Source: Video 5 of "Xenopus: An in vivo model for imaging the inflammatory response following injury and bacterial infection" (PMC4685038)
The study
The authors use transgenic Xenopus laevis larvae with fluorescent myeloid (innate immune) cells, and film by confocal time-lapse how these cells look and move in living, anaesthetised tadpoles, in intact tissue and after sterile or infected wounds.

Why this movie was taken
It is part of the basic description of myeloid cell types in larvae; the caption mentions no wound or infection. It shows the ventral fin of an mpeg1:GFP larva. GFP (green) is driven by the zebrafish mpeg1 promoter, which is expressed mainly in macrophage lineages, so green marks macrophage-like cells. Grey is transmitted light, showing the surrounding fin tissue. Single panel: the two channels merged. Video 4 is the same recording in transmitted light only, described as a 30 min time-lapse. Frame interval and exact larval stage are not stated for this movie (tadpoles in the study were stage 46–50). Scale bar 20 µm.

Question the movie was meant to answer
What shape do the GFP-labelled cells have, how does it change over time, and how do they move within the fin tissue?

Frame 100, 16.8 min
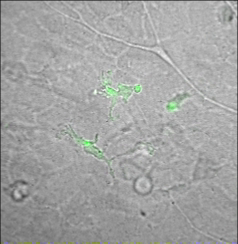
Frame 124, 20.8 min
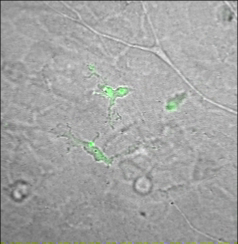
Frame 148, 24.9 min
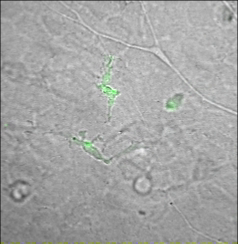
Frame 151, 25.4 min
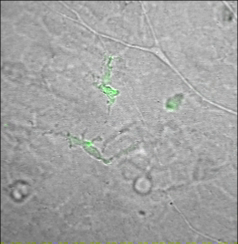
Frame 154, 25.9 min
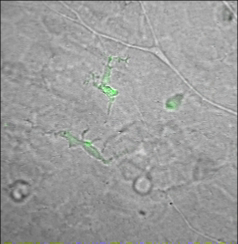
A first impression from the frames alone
An inclusion jumps forward, slips back and then probably passes the bead into the front. Seen: the small GFP-excluding spot sits in the rear junction until 16.3 min, is about 10 µm forward by 16.8 min, and moves back as the rear refills by about 20 min. A similar dark node lies ahead of the bead at 24.9-25.4 min. Inference: its movement follows the filling and emptying of the rear, so it may be a passive tracer of bulk, pressure-driven flow that reverses direction. Motor transport of a phagosome or vacuole is the main alternative. That the later node is the same object is probable but not shown.

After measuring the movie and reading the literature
A speck shuttles through a crawling macrophage
In one crawling tadpole macrophage, a single dark speck dashed about 16 µm forward, drifted about 6 µm back, returned and passed through a bright node to the cell's front, mostly in the direction the cytoplasm was shifting but not always at the same speed.

The cause of the movement cannot be settled from this film: one cell, 30 s sampling, no perturbation, no organelle label. What is certain is the movement itself.

The lower macrophage crawls through fin tissue, shifting cytoplasm between rear and front past a bright, nearly fixed node. Inside it is a dark speck 1-2 µm across. Video 4 is the same recording without green overlay, stamped every 30 s. The speck was placed by eye and refined in 32 of 32 images, at 7-16 times background noise. It stays in the rear junction until 16:00, advances 9.7 µm then 6.2 µm, slips back 5.9 µm in six steps, returns, pauses by the node and reaches 35.5 µm at 26:00. The node's own mark stays behind, so the later front node is the same object. That it excludes GFP is not shown: GFP is a z-projection.

Does it trace bulk flow? Taking projected GFP as volume, I predicted each step from plug flow. Direction agrees in 19 of 20 sizeable steps and r = 0.78 beats all shifted controls. Three of three return steps at 20:00-21:30 match in speed. Yet without both jump steps a shifted series does better (0.77 against 0.70), so the statistical link leans on one event. A speck in the second macrophage also moves close to prediction (5.6 against 7.3 µm, r = 0.83), though a retracting rear would carry it anyway.

Does it exceed flow? In the one jump, yes: 15.9 µm against at most 10.2. At the node it runs ahead (13.4 against at most 8.0), but then waits while cytoplasm catches up, so the full passage is 17.8 against 18.4 µm. I had read this as forward rectification; the counts reject it, since only 3 of 7 backward steps are slower than predicted, and the slip deficit disappears with area weighting.

The best account is an organelle carried largely by cytoplasmic redistribution, with added transport in the jump. Non-uniform passive flow is close behind; motor transport alone is less likely. Identity and mechanism are untested.

The paper uses this field only to show cell shape (Fig. 1E); the Video 5 still, Fig. 2 and Fig. 6 do not show the speck's behaviour. The nearest opened paper, PMC5719076, describes bidirectional small phagosomes in cultured macrophages. What is left as new is a single in vivo track set beside cytoplasmic redistribution: a new case of known kinds of movement.

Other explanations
1. Passive tracer in non-uniform, reversing flow (about 0.35, raised). For: direction in 19 of 20 steps; passage total equals prediction; second cell's speck moves close to prediction (r = 0.83), though there a retracting rear would carry it anyway; centre-line particles can move up to about twice the mean. Against: jump 1.6-1.8x prediction by intensity; slip at 17:00-20:00 only 5.9 against 9.0-10.1 µm by intensity (not clear by area). Nucleus, side processes and z-projection may bias the estimate.

2. Purely motor-driven transport, coincident with shape change (about 0.14). For: reversals and pauses are usual for 1 µm phagosomes (PMC5719076); the peak of 0.32 µm/s lies in the 0.2-0.7 µm/s in vitro dynein range quoted there; the shift control fails without the jump. Against: direction agreement and the speed match in the return.

3. Two objects or identity swap (about 0.05). One speck at every 30 s image and a separate, stationary node mark argue against it; the 16:00-16:30 gap is unsampled.

4. Drift, splice, focus or debris outside the cell (about 0.01): drift under 0.6 px, speck inside the outline as it turns.

5. Nucleus: too small (1-2 µm). Centrosome: not excluded optically, but not normally a dark refractile body.

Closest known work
Nearest opened: PMC5719076. Same: 1 µm phagosomes in macrophages move both ways with pauses, measured over 30 s; actin matters more for small ones, dynein for large. Differs: swallowed beads in cultured cells, mean 1.9-2.5 µm/min; no comparison with cytoplasm shift in the passages read. Left as new: one in vivo track in a migrating tissue macrophage set beside cytoplasmic redistribution.

PMC13008352 (opened): cytoplasm sustains pressure gradients and flows; cites inferred fluid flow in migrating cells. No organelle in a tissue macrophage.

PMC9674339 (opened): zebrafish microglia carry phagosomes from branch tips to the cell body; centrosome moves between branches. Inward and tied to engulfment.

PMC12516128 (opened): zebrafish Langerhans cell MTOC averages 1.3-1.8 µm/min; no granule shuttling in passages read.

PMC12307229 (opened): dendritic cells in tight spaces place MTOC, Golgi and lysosomes ahead of the nucleus; no single-organelle reversals in passages read.

PMC13503823, PMC5954897, PMC9452499 (abstracts only): uropod endolysosomes in T cells; opposing motors on phagosomes and lysosomes.

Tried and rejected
Forward rectification (my earlier reading): rejected. Forward steps beat prediction in 11 of 13 (10-11 across settings), but backward steps are slower than predicted in only 3 of 7 (2-3 of 7 across settings); four, at 13:00, 13:30, 17:30 and 18:00, are faster. Over the whole track the stepwise sums are 33.1 µm observed against 22.5-25.5 predicted, the excess arising in the single jump and the 18:00-20:00 slip (-3.8 against -8.6).

Unseeded tracking failed. Speck against GFP centroid (r = 0.77; steps 0.47) was too weak because free GFP diffuses within 30 s. Area weighting gives r 0.47-0.80 and a slip of -4.2 to -8.3 µm around the observed -5.9, so the slip deficit is not robust. Lag test peaks at zero; 30 s is too coarse for order. Literature searches found no report in Xenopus; open-access titles and abstracts only.

